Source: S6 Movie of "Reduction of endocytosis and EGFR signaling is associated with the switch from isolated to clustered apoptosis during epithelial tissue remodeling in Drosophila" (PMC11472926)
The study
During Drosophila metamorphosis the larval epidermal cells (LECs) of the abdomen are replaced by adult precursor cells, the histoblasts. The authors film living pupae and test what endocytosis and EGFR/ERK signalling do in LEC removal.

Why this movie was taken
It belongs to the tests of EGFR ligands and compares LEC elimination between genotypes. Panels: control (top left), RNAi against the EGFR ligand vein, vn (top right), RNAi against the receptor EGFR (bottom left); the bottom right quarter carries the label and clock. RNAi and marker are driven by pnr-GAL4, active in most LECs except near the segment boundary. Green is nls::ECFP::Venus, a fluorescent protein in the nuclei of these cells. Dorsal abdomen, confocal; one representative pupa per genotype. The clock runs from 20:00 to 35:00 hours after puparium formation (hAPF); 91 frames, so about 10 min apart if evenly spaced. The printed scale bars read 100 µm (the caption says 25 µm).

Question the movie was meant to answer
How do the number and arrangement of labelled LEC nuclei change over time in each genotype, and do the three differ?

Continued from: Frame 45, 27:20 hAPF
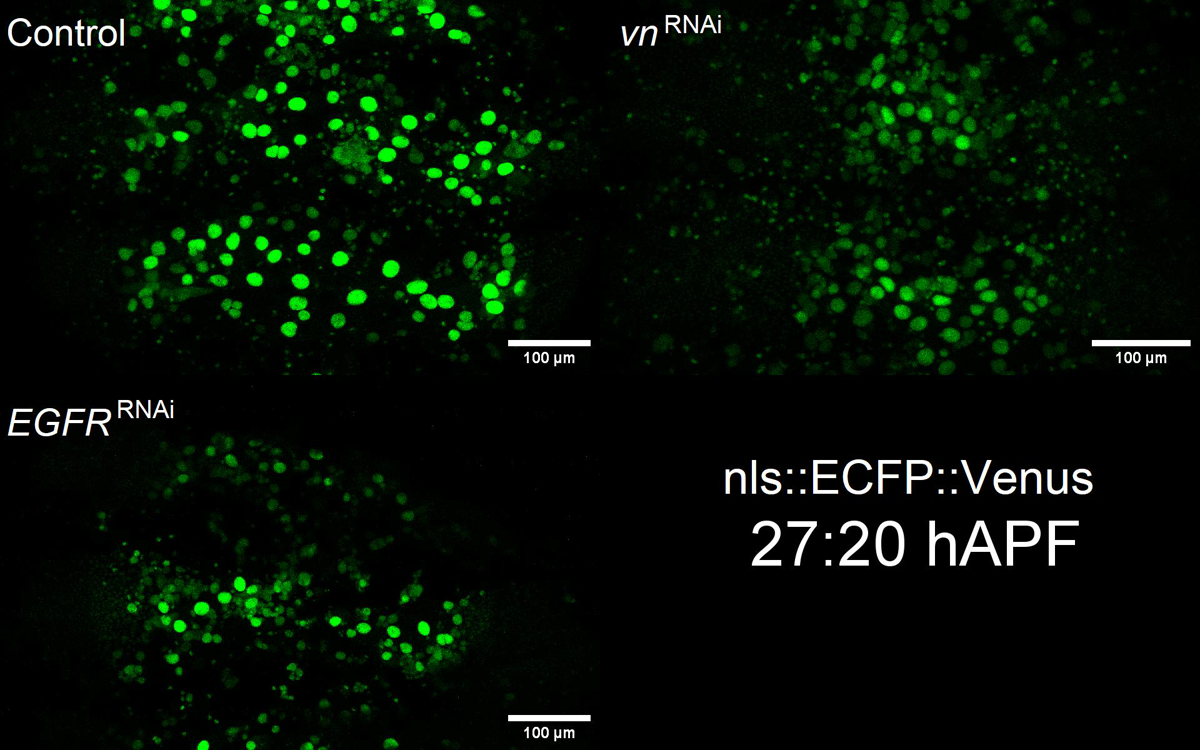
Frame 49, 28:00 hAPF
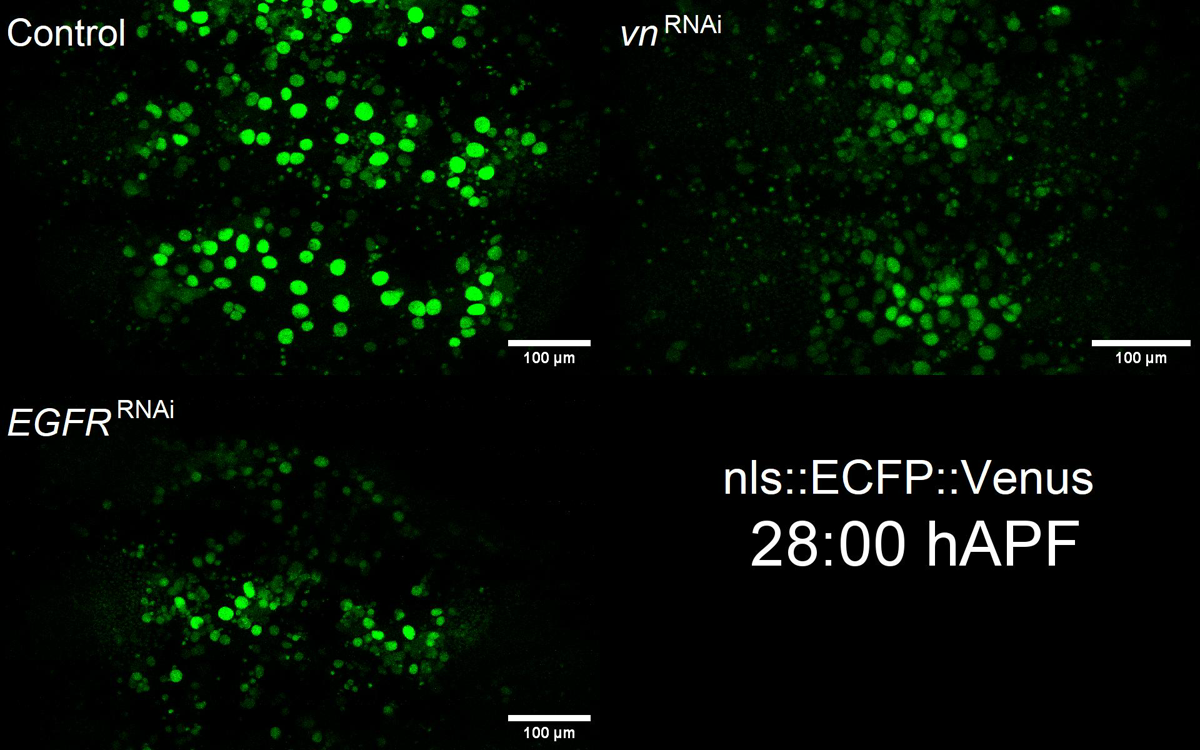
Control LECs start dying at new sites while earlier corpses are cleared. In the anterior of the two fully visible bands, the rounded granular cluster near the midline loosens into scattered small bodies by 28:00. A neighbouring LEC fills with diffuse marker at 27:50 as its nuclear signal becomes smaller and irregular. Granules also gather among the lateral nuclei of that band. In the posterior band, the lateral streak, visible since 23:50, contracts into a broader mass, perhaps as a slow-dying LEC releases lateral tension or loses attachment, and haze appears at the opposite end. The outer nuclei move toward the midline at about 10 µm per hour, so survivors rearrange as well as die.

vn RNAi LECs crowd medially: the posterior band draws in from both sides at about 25 µm per hour without an obvious burst. The histoblast fronts behind it are now only about 235 µm apart, so movement probably contributes much of its narrowing.

EGFR RNAi LECs lose bright nuclei fast, about a third within 40 minutes, especially in the middle band's two lateral groups, whose outer ends retreat before the histoblasts. The midline gap persists with the two histoblast fronts still about 400 µm apart, so LECs are dying well before histoblasts reach them. The anterior band also dims, though focus could contribute.

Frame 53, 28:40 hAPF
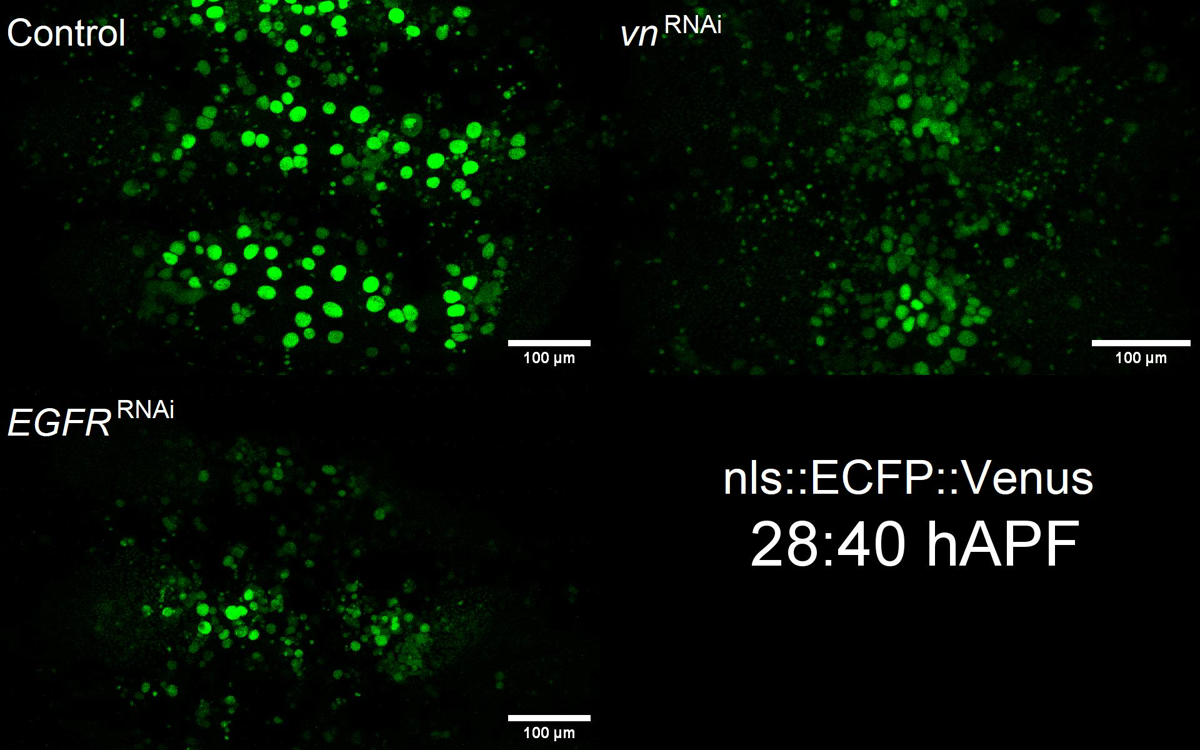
Histoblasts are closing in on the remaining LECs from both sides while LECs continue to die. In the control, the faint carpets of small, tightly packed nuclei behind the bands advance to about 475 µm apart, and the outermost LECs move medially at about 16-20 µm per hour, roughly twice their earlier speed; whether they are pushed or pulled is not shown. In the posterior band, the lateral row closes in on the medial nuclei and most nuclei stay intact, so narrowing here is largely movement.

Control deaths run at different speeds. The LEC that began leaking at 27:50 becomes a rounded cell by 28:40, its outline filled with marker around a small, fading nuclear remnant; it has not fragmented after 50 minutes. A hazy patch at the posterior band's anterior edge instead breaks into small bodies by 28:40. Haze also fills in around the older midline granules, perhaps from another dying LEC or a haemocyte.

vn RNAi LECs draw into a narrow, crowded midline column between histoblast fronts less than 200 µm apart, again without a distinct burst.

EGFR RNAi LECs keep dying: one lateral group of the middle band turns largely into a hazy, granular mass, and granules gather in the anterior band, so its earlier dimming was probably not just focus. The midline gap lies between fronts still about 365 µm apart.

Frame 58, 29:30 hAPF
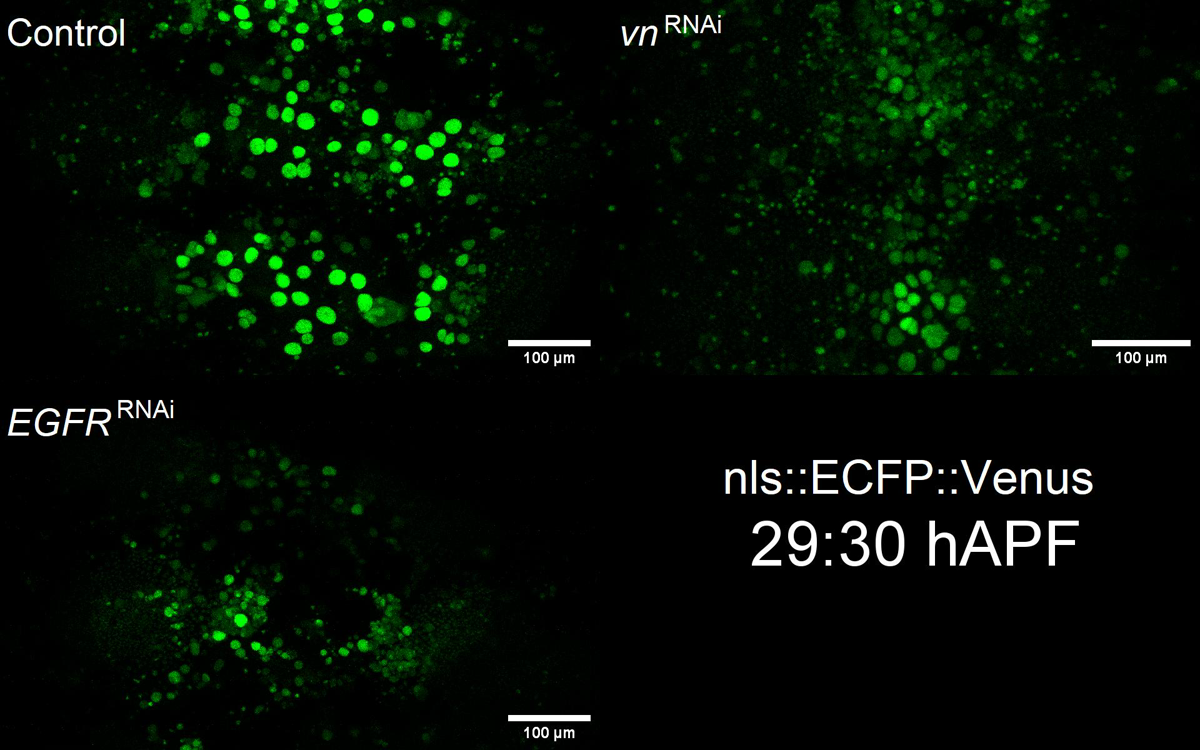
Control LECs die through a sequence now seen more clearly: the nucleus breaks up, marker leaks, and the cell rounds. In the posterior band, two adjacent bright nuclei become smaller and lobed by 29:00. Haze surrounds them at 29:10, and by 29:30 a single oval, marker-filled outline remains, so they may have belonged to one cell or to two dying neighbours. The LEC that began leaking at 27:50 loses its nuclear remnant only now, leaving a dim patch after 100 minutes; death speed clearly varies. The lateral haze in this band turns granular, while most nuclei stay intact and both ends draw in at more than 20 µm per hour, the histoblast fronts behind them now about 430 µm apart.

vn RNAi LECs narrow further into the midline column, held between histoblast fronts about 130 µm apart. The posterior band loses its lateral nuclei, by movement or death, and specks increase around its dimming anterior band, suggesting that fragmentation contributes more to the loss.

EGFR RNAi LECs have few bright nuclei left. Haze and granules surround one survivor in one lateral group, the opposite group is mostly granular, and the gap between them widens although both histoblast fronts keep advancing, so loss outpaces medial movement.

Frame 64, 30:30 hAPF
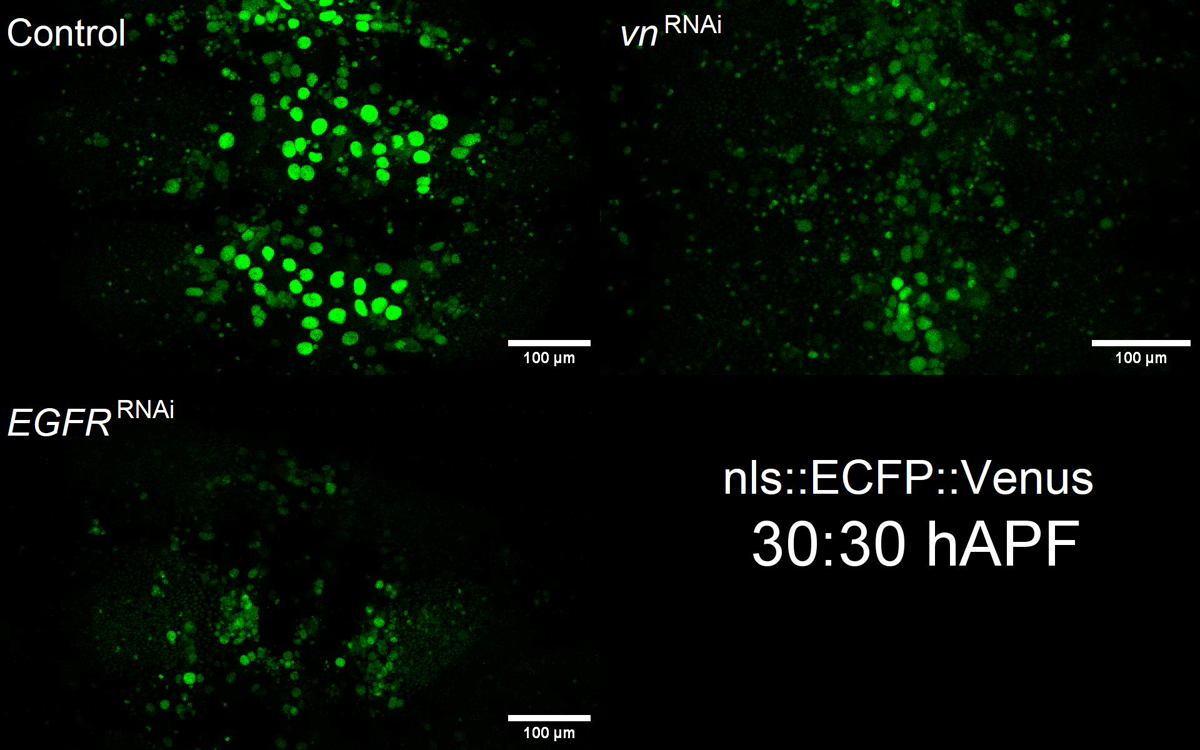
Control LECs close ranks around a dying neighbour, so loss and movement now look coupled. In the posterior band, the oval, marker-filled outline turns irregular at 29:40 and shrinks to a dim remnant by 29:50. The lateral nuclei beyond it then move medially into that space, mostly by 30:00, while the nuclei on its medial side shift little. The faint histoblast carpets also advance, closing from about 430 to 355 µm apart, so an extruding cell pulling in its neighbours, histoblasts pressing from behind, or both could move them; cell outlines are not visible. New haze appears toward the opposite side of this band around 30:00-30:10, including a streak among intact nuclei. In the anterior band, an older hazy cell loosens and disperses.

vn RNAi LECs now lose sharp nuclei even in the compact posterior midline group, with haze and specks beside the remaining ones. Its shrinkage therefore reflects probable death as well as crowding between histoblast fronts about 90 µm apart.

In EGFR RNAi, the bright survivor in one lateral group no longer stands out at 30:30 from the granules around it. Both groups are now mostly small bodies, lying at the medial edges of histoblast carpets still about 280 µm apart, and survivors do not refill the midline gap.

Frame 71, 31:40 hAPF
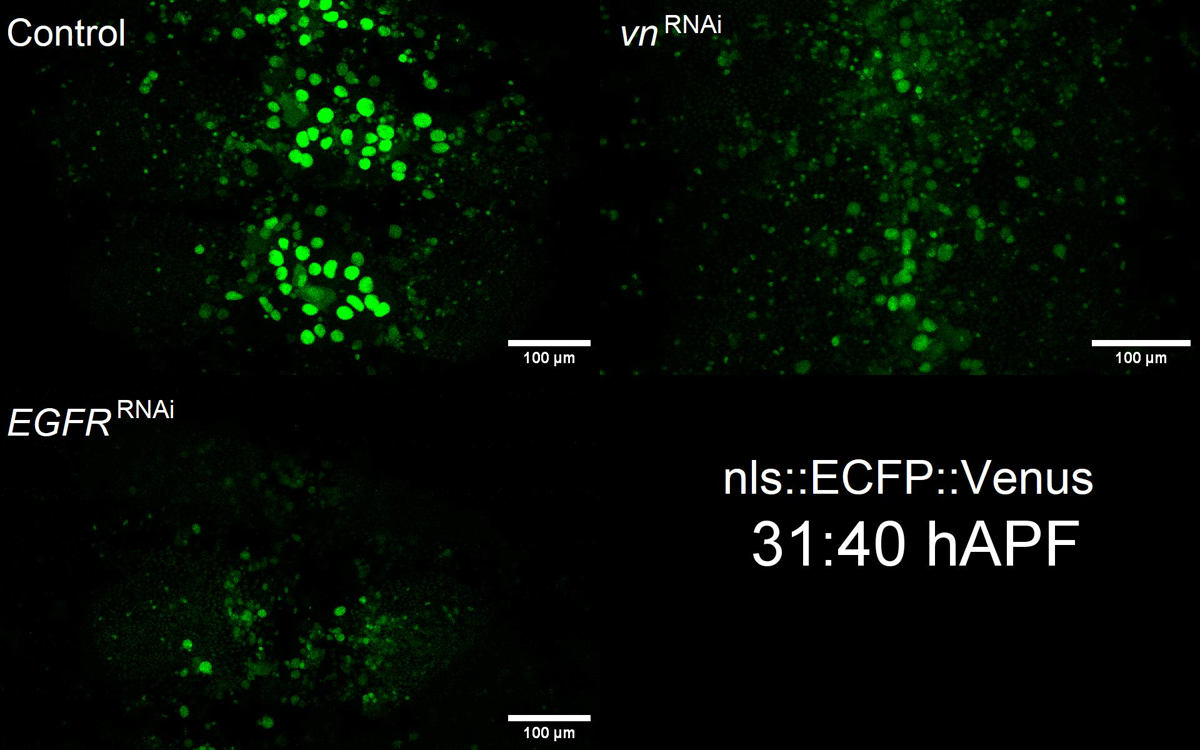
Control LECs now die inside the posterior band as well as at its edges, while the survivors keep drawing together. Near the middle of this band, one nucleus loses its sharp outline by 31:20. Diffuse marker spreads around it, and by 31:40 it is a hazy patch ringed by intact nuclei. The ring suggests neighbours closing around a dying cell, but the histoblast fronts also close from about 355 to 295 µm apart and carry the band's lateral nuclei inward, so extrusion and histoblast advance cannot be separated here. In the anterior band, a hazy, cell-sized patch appears beside the midline by 31:20 among nuclei that stay sharp. Bright control nuclei are now down to about half their peak number.

vn RNAi LECs are reduced to a thin, broken midline file between nearly stationary histoblast fronts, about 70 µm apart. Bright nuclei become fewer and dimmer while small bodies lie scattered well beyond the file over the histoblasts, consistent with debris dispersing, perhaps inside haemocytes.

In EGFR RNAi, both granular groups loosen and fade, and the anterior remnants almost vanish, so clearance probably dominates. The histoblasts behind them advance to about 205 µm apart. A few bodies enter the midline gap ahead of this front, more like drifting or haemocyte-carried debris than LECs closing it.

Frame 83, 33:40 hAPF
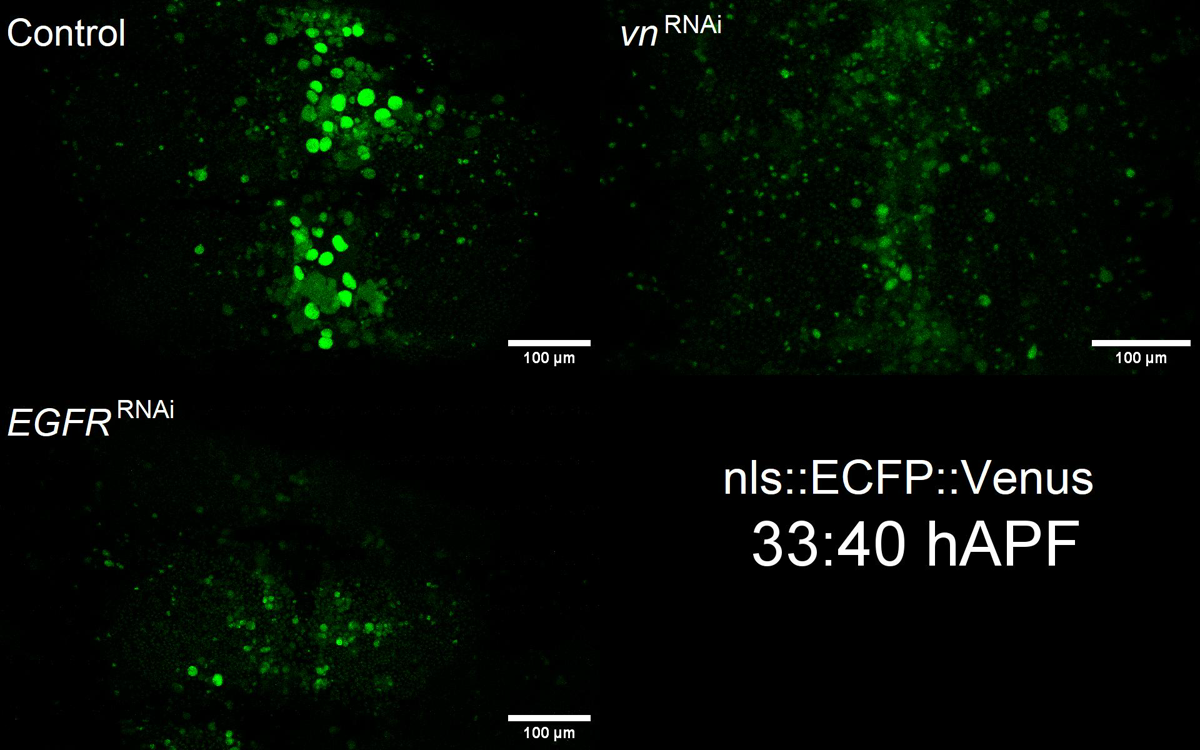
Control LECs are in late closure: the last survivors converge on the midline while a cluster of them dies within the last 40 minutes. In the posterior band, the nuclei on one flank line up along the anterior-posterior axis by 32:40, probably pressed into a front by the histoblasts, whose two sheets close from about 295 to 160 µm apart. The ringed hazy cell stays nearly unchanged until 33:20, so it dies slowly. The opposite flank then gives way: a lateral nucleus becomes hazy at 33:20, and by 33:40 haze and granules occupy that side, leaving clearly fewer sharp nuclei. In the anterior band, a cell that leaked marker around 32:00 turns granular as its neighbours close in.

vn RNAi LECs leave mostly diffuse marker in a midline strip about 60 µm wide, with only a few small, dim nuclei. In EGFR RNAi, the histoblast sheets advance into the midline gap, their small nuclei appearing within it by about 32:20 and leaving only a narrow slit in places at 33:40. The small bodies on both sides shift inward with the sheets, so histoblasts probably carry the debris as they close the surface the LECs left.

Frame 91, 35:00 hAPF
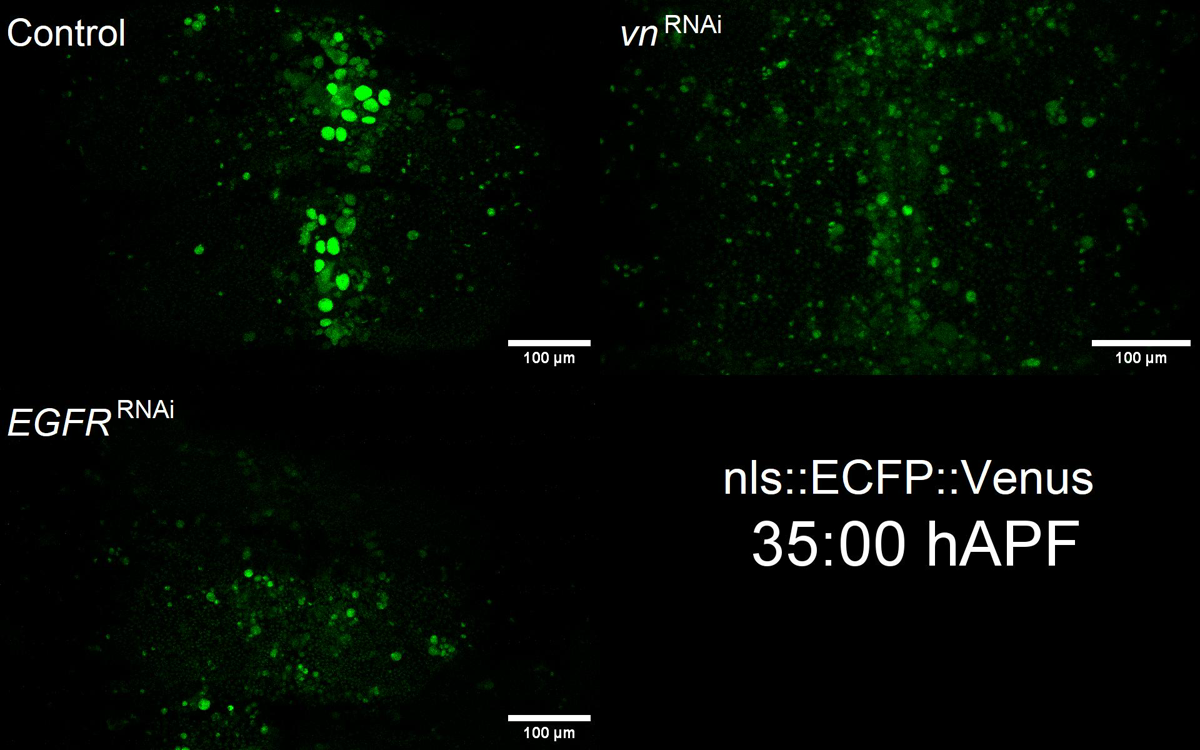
Control LECs are close to being replaced but not finished: by 35:00 the posterior band is a file one or two nuclei wide between histoblast sheets about 100 µm apart, while the anterior band keeps a compact group. The ringed hazy cell shrinks from about 34:10 as nuclei close over its place, and the hazy flank turns granular and fades. New deaths continue, with haze spreading at the band's anterior end by 34:20 and its posterior-most bright nucleus giving way to granules by 34:50-35:00.

vn RNAi retains only a few small nuclei or bodies in a strip of diffuse midline marker that no longer narrows. In EGFR RNAi, the two histoblast sheets meet: small nuclei now run across the midline with scattered bodies over them, so the gap is closed by histoblasts rather than by surviving LECs. Tight clusters of bodies away from the midline in both knockdowns could be haemocytes packed with debris.

Intact LECs thus disappear first in EGFR RNAi, then vn RNAi, and last in the control. This fits Vein-EGFR signalling delaying LEC death, but with one pupa each and different starting arrangements, it is not proof.

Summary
The pupal abdomen replaces its polyploid LECs with histoblasts, and LEC loss should keep pace with histoblast advance. The marker shows LEC nuclei strongly and, very faintly, a sheet of small nuclei about 5 µm apart, probably histoblasts, closing in from both sides.

At 20:00 hAPF all three pupae hold transverse bands of LEC nuclei. Control LECs die mostly singly: marker leaks from the nucleus, the cell fills with haze, then small bodies form and disperse, consistent with apoptosis and clearance. Survivors drift medially from about 24:00 and reach 20-25 µm per hour by 28:30-30:30. By 35:00 a narrow file and a compact group remain, still dying.

vn RNAi LECs die from about 21:20, dim, and are swept medially at 20-30 µm per hour from about 24:00, forming a midline column between histoblast fronts by 28:40-29:30. EGFR RNAi LECs thin throughout. After deaths at 26:30-26:50 they leave a midline gap, and by 30:30 mostly small bodies remain. Histoblasts, not LECs, later close it, meeting by 35:00.

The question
Largely yes. Bright LEC nuclei halve at about 25:10-26:30 in EGFR RNAi, 27:30-29:20 in vn RNAi, and 31:40-31:50 (from its peak) in the control; ranges reflect two brightness cut-offs, and dimming in the knockdowns, especially vn RNAi, exaggerates their loss. Arrangement differs too: at 29:30 the control keeps broad bands (histoblast fronts about 430 µm apart), vn RNAi has a crowded column (about 130 µm), and EGFR RNAi has two mostly granular groups around an empty midline (about 330 µm). So EGFR RNAi LECs die well ahead of the histoblasts, whereas vn RNAi LECs stay packed between fronts that arrive early. This fits Vein and EGFR delaying LEC loss. However, there is one pupa per genotype, the knockdowns already looked different at 20:00, and the vn pupa may simply be older. Faint marker in the histoblasts suggests that the RNAi also acts there, and EGFR drives their divisions (PMC2672598).

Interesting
1. Ligand and receptor knockdown give different patterns: a midline column versus a gap. Other ligands, or Vein from outside the pnr domain, may maintain some signalling; knockdown strength or stage may differ. Fairly sure of the pattern, unsure of the cause. Test: an ERK reporter, several RNAi lines and combined ligand knockdowns, with histoblast fronts marked and replicates.

2. Control death varies in speed: many cells fragment about an hour after leaking, one took about 100 minutes to lose its nuclear remnant, a ringed hazy cell lasted over two hours, and a stretched hazy cell, if one cell, about four. Extrusion, caspase activation or engulfment could be limiting. Fairly sure of the variation. Test: film a caspase sensor, cell membranes and labelled haemocytes together.

3. Neighbouring LECs sometimes die together: in vn RNAi (21:20-22:00), EGFR RNAi (26:30-26:50), and the control, where six crowded nuclei break down within one shared haze (26:10-26:40). The study's companion movie labels clustered apoptosis, with loss of transient EGFR activity, in EGFR RNAi. Missing survival signals, crowding, a shared cytoplasm or chance could explain it here. Low confidence. Test: compare death positions and times with randomised data, mark membranes, and ablate single LECs while imaging ERK.

